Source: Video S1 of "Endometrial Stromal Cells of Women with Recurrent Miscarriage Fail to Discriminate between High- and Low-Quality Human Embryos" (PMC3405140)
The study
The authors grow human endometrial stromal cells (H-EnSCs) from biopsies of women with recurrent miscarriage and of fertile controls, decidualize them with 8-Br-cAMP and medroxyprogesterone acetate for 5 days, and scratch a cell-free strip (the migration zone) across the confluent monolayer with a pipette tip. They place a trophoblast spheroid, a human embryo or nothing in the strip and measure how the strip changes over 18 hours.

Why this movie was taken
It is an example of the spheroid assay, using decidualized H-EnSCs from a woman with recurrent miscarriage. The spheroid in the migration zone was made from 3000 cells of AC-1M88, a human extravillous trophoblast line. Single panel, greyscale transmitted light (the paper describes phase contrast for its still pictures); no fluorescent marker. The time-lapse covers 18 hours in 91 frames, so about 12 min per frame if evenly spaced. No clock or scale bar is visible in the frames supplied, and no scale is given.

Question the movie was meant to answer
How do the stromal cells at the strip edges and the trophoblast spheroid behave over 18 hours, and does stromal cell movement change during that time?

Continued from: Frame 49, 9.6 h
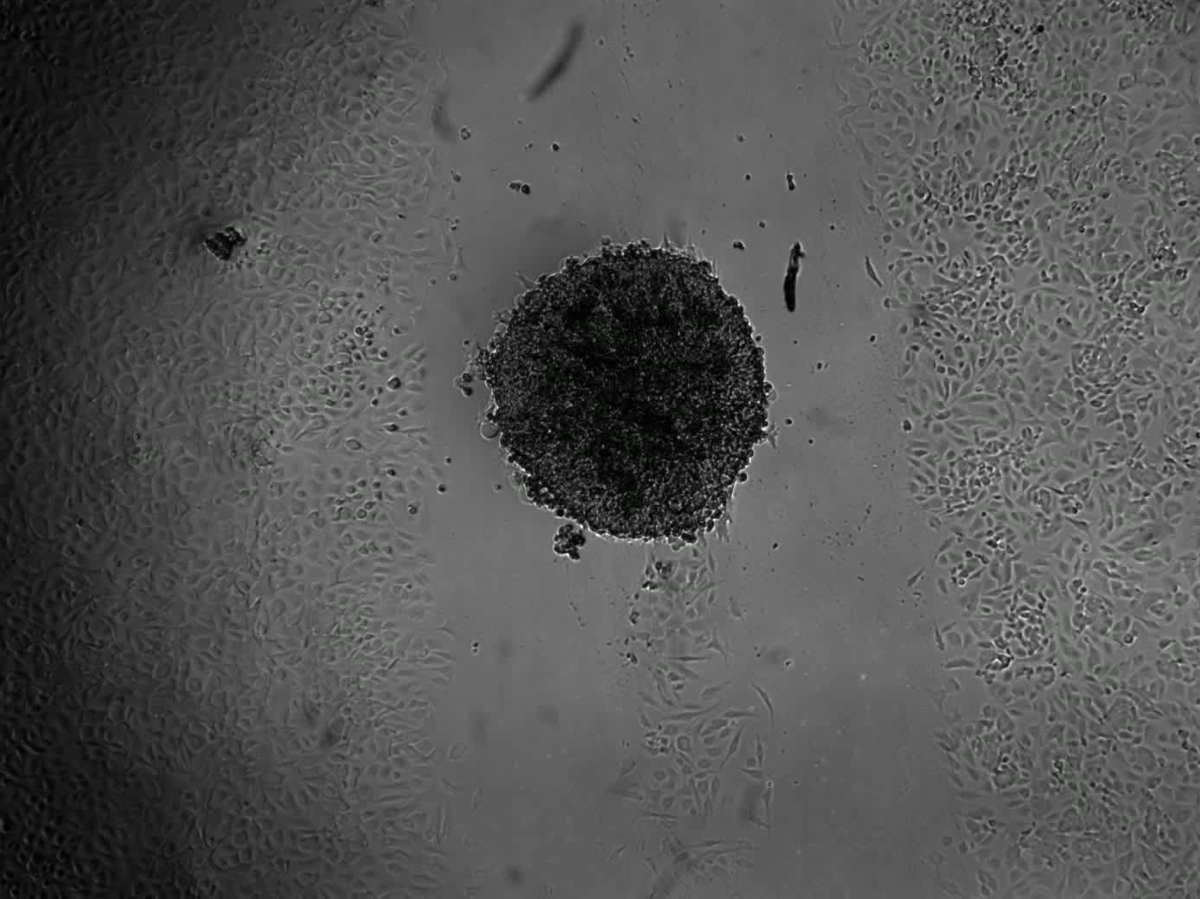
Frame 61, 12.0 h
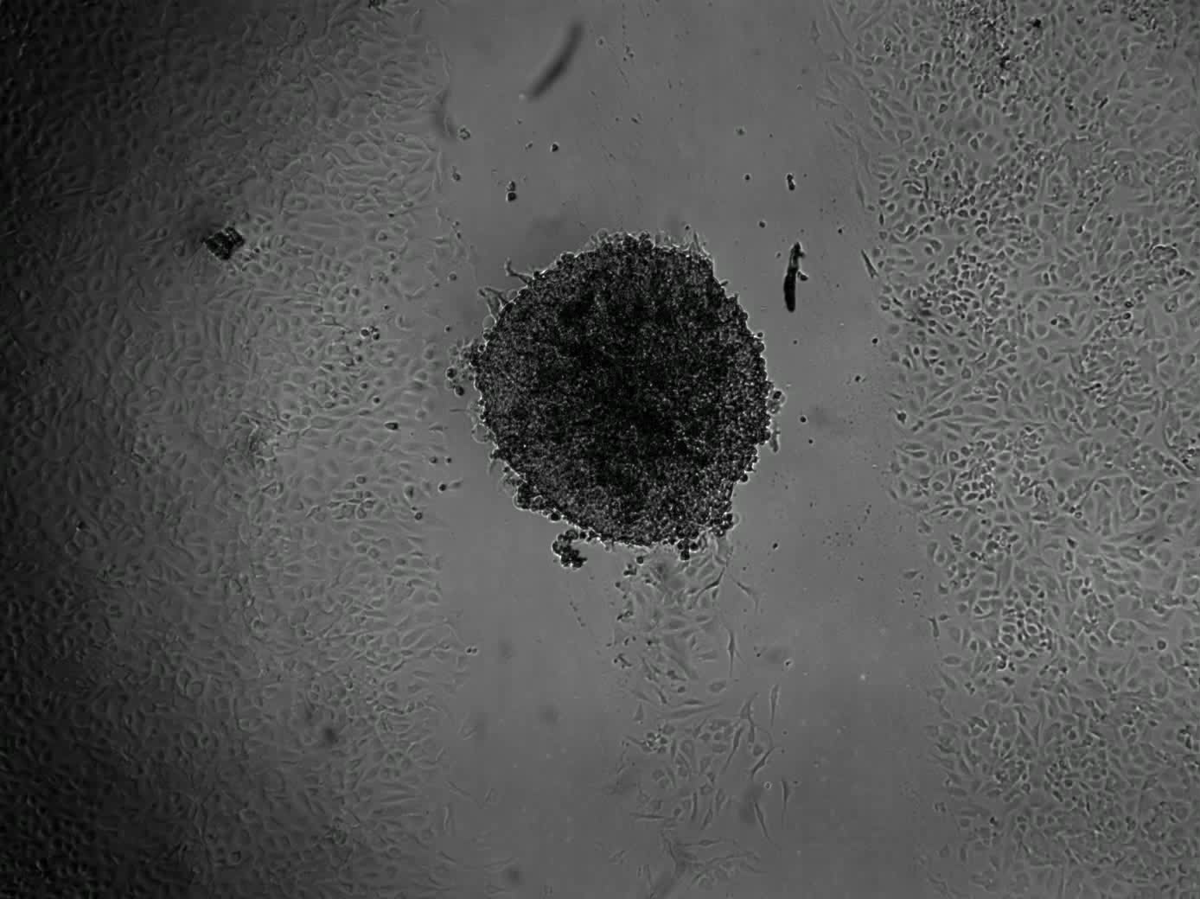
The trophoblast spheroid is gripping the dish more firmly. At its upper left rim, a short point lengthens and is joined by several thin, sometimes branched projections by about 10.8 h, which persist to 12 h. That strengthens the case for actin-driven protrusions held by integrin adhesions. The spheroid widens by another 5–6%, a little faster than before, so adhesion may now be pulling the rim outward. The lower left cluster stays tethered to the rim. No broad, spread outgrowth shows invasion.

The surviving trail's top cells now lie along much of the spheroid's lower edge, extending the likely contact, while lower down its spindle cells keep fanning outward. Both main margins still gain only about a cell width. Inside the right-hand sheet, however, cells begin to shift position more from frame to frame by about 12 h than they did at 5–10 h, in no common direction. The left sheet changes less. This looks like the start of a rise in undirected motility, too far from the trail for its trophoblast contact to explain.

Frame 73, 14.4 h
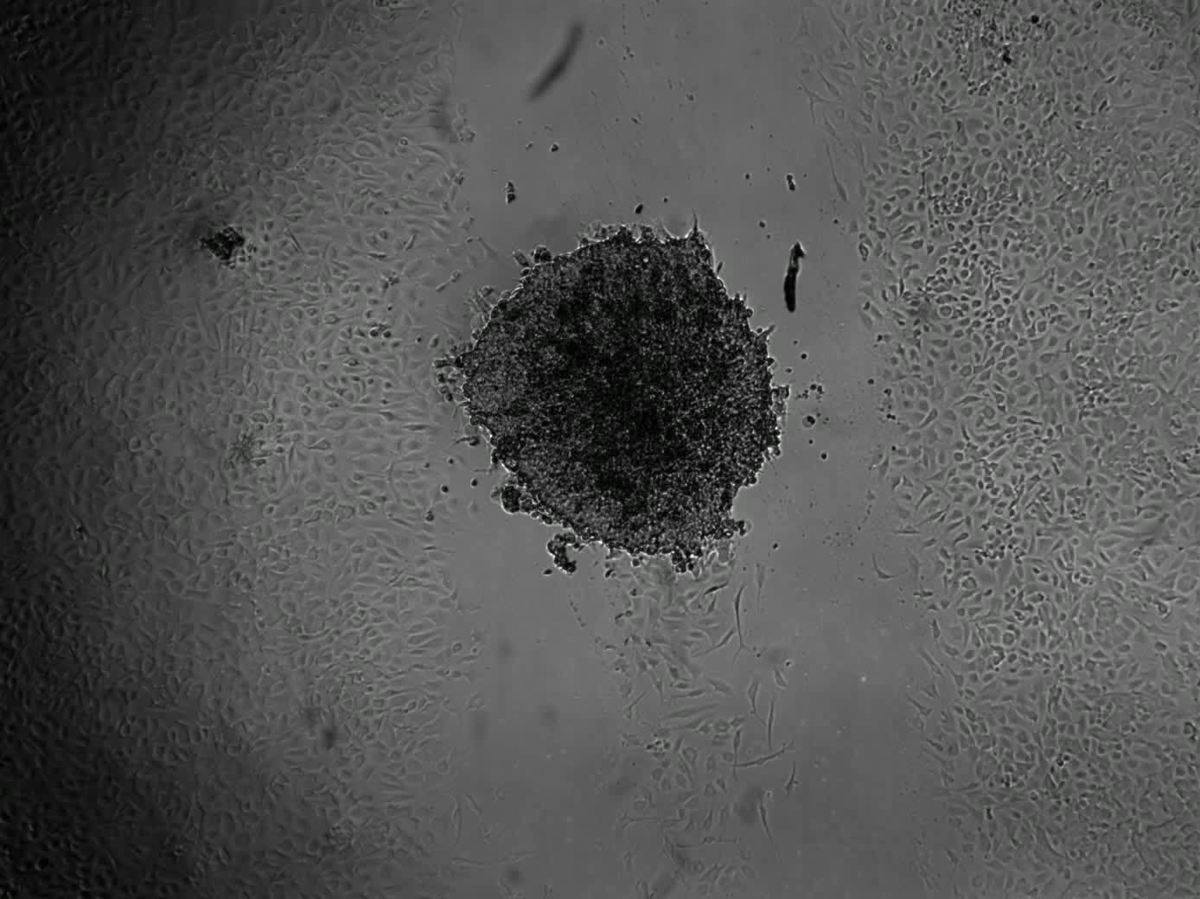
The stromal cells are now clearly moving faster. In both sheets, also well behind the edges, cells change position more in each interval than at 5–10 h, about twice as much on the right and about one and a half times on the left. Interior cells move in mixed directions, so motility rises more than directed advance. The margins still gain only about one cell width, with spindle cells scattered ahead of the right front. Because cells far from any trophoblast take part, contact cannot be the general cause; recovery from wounding, changing medium or a diffusible signal could be. Below the spheroid, its edge reaches over the trail's top cells, while lower trail cells keep dispersing, so no general attraction toward trophoblast is evident.

The trophoblast spheroid is probably pulling itself outward by traction rather than just relaxing. It widens by about another 5–6%, at a rate similar to the previous 2.4 hours, and its round outline becomes angular, with corners toward the left sheet and at the upper and lower right. Spikes multiply at its rim, and a long one persists at the upper right corner. Actomyosin tension on a few integrin anchors would stretch the rim this way. Its left and lower left parts transmit more light, as if thinning. A few rounded cells still come off, no broad flat outgrowth emerges, and the left stromal front and the spheroid now nearly meet.

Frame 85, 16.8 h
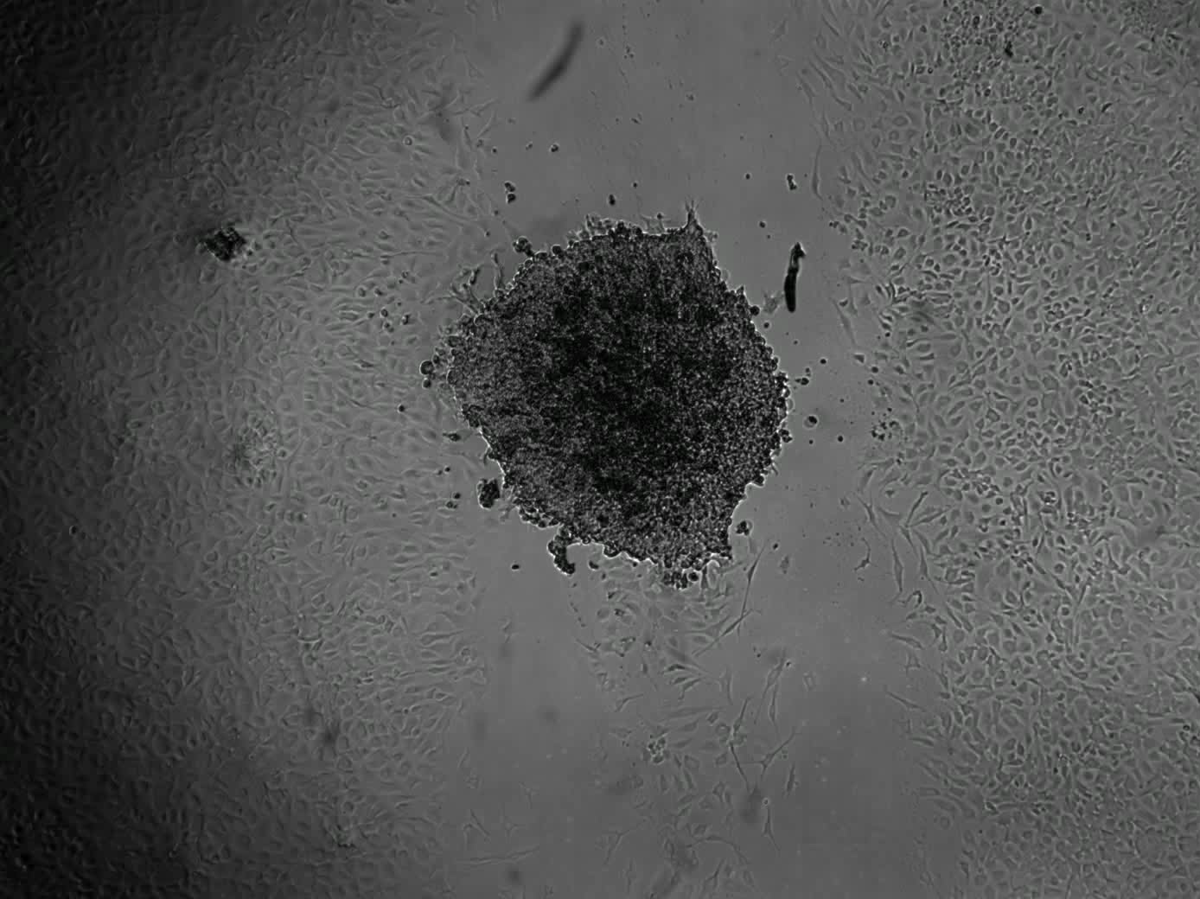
The stromal cells keep speeding up, and the rise now shows at the edges. Beside and above the spheroid, spindle cells stream out of the left sheet, carrying its upper front forward by about two cell widths; the right margin gains similarly along its middle and lower parts, where cells lengthen into long spindles. The lower left front hardly moves. Within the right sheet, cells rearrange so much that their pattern is largely changed after 36 minutes. These cells remain apart from the spheroid, so direct contact cannot explain their movement.

The trophoblast spheroid is still spreading by traction, more slowly than over the previous interval: it widens by about 4%. Its edges become straight or hollowed between corners at the upper right, lower right and left, the shape expected when actomyosin tension pulls between a few firm adhesions. Its left part keeps thinning. One rounded cluster on the lower left side comes free by about 15.6 h and another stays behind at the lower right as the rim pulls inward, whereas the older cluster on the lower edge stays tethered. One or two flat, pale cells appear beside the withdrawing lower right rim; they could be stromal cells uncovered from beneath it or trophoblasts that have spread. A clear, swollen cell grows at the left tip, probably blebbing or injured. Thin, branched processes lengthen at the upper left, bridging toward the left sheet; contact there now looks likely, but which population owns them is unclear. Broad trophoblast invasion is still not visible.

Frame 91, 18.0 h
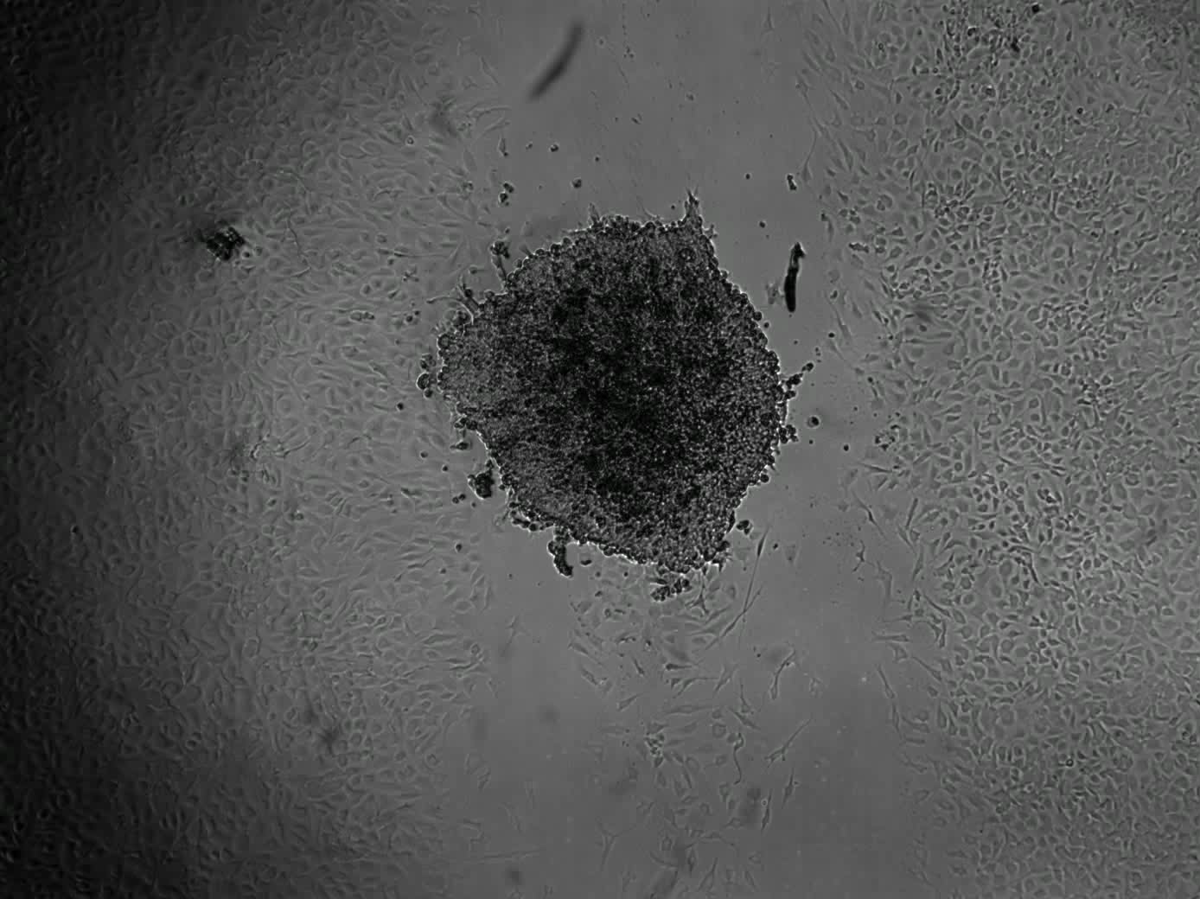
The trophoblast spheroid keeps spreading slowly while redistributing its grip. It widens by another 2–3%; its left side creeps outward by about a cell width and keeps thinning, while part of its lower rim draws inward, leaving rounded cells behind as a cluster over the trail. Contractile tension probably reshapes the mass as weak adhesions fail and others hold. The upper right spike stays anchored and the upper left processes persist toward the left sheet. Even at 18 hours, no broad flat outgrowth has formed; a few flat cells and processes lie against the lower rim, but whether they are trophoblast or stromal cannot be told.

The stromal cells remain at their fastest. On the left, separate spindles continue to leave the upper front; on the right, those along the lower margin do the same, and trail cells beneath the spheroid lengthen and disperse. The strip stays open. Across the movie, stromal movement passes through three phases: respreading in place, slow advance with quiet sheets, then a rise in motility from about 12 h that involves the interior as well as the edges and is stronger on the right. Closure speeds up less than the cells do, because much of the movement is not directed into the strip. Without a spheroid-free strip for comparison, a soluble trophoblast cue remains possible but unproven.

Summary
Wounding gives decidualized stromal cells free edges from which actin-driven protrusion can carry them into open space, while the trophoblast spheroid models an embryo that could signal to them. At 0 h the stromal cells were clumped and poorly spread. They rounded out and flattened onto the dish by about 2.4 h, then crept into the strip from both sides, led by single pointed or spindle-shaped cells. From about 12 h, cells throughout both sheets moved faster. Cells surviving in the strip lengthened and dispersed, probably touching the spheroid's lower edge by about 9.6 h. The strip narrowed by roughly a fifth to two fifths, depending on place, but stayed open.

The spheroid widened by about 15–17% in 1.2 h, too fast for growth, so it probably relaxed or swelled. It slowed to a minimum at 5–7 h as projections grew from its rim, then spread again from about 7 h into an angular, thinner mass about 60% wider than at the start. Traction on integrin adhesions probably drove this later phase. It shed rounded cells, but no broad flat outgrowth appeared.

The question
Stromal movement does change. Shape change dominates at first; the sheets are quietest at about 5–10 h, while their edges advance slowly; motility then rises until 18 h. Displacement over 36 minutes inside the right sheet roughly triples between 7 and 17 h, and in the left sheet nearly doubles, assuming evenly spaced frames. Interior movement has no common direction, so the fronts speed up less, most clearly at the upper left and lower right after 14 h. The spheroid first expands, then anchors and spreads without visible invasion. Whether trophoblast causes the stromal change cannot be judged without an empty strip, fertile-control cells and single-cell tracking.

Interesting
First, spheroid and stromal cells broaden together in the first 1.2 h. They may share a response to warming, osmolarity or handling, which would confound early migration measurements. The sheets in the paper's embryo movie start flat and unclumped, so this is not inherent to scratching. Moderately likely, though focus may contribute. Equilibrating the dish and imaging before wounding would test it.

Second, the late rise in motility includes cells far from the spheroid. In other work, medium from AC-1M88 cells attracted stromal cells but did not raise their undirected movement [PMC3549986], so a soluble trophoblast cue alone fits poorly. Stromal sheets in the embryo movie also become more mobile with time. I favour recovery or changing medium. Empty strips, fresh medium late in the run, and spheroids or conditioned medium added at different times would separate these.

Third, the spheroid spreads as a mass, with its left side thinning most and fine processes bridging toward the nearby left sheet. Stromal matrix or contact may guide its adhesion, but uneven attachment is equally plausible, and which cells own the processes, and the flat cells at its lower rim, is unknown. Differently labelled populations, stromal-free dishes, integrin blockade and myosin inhibition would distinguish these.

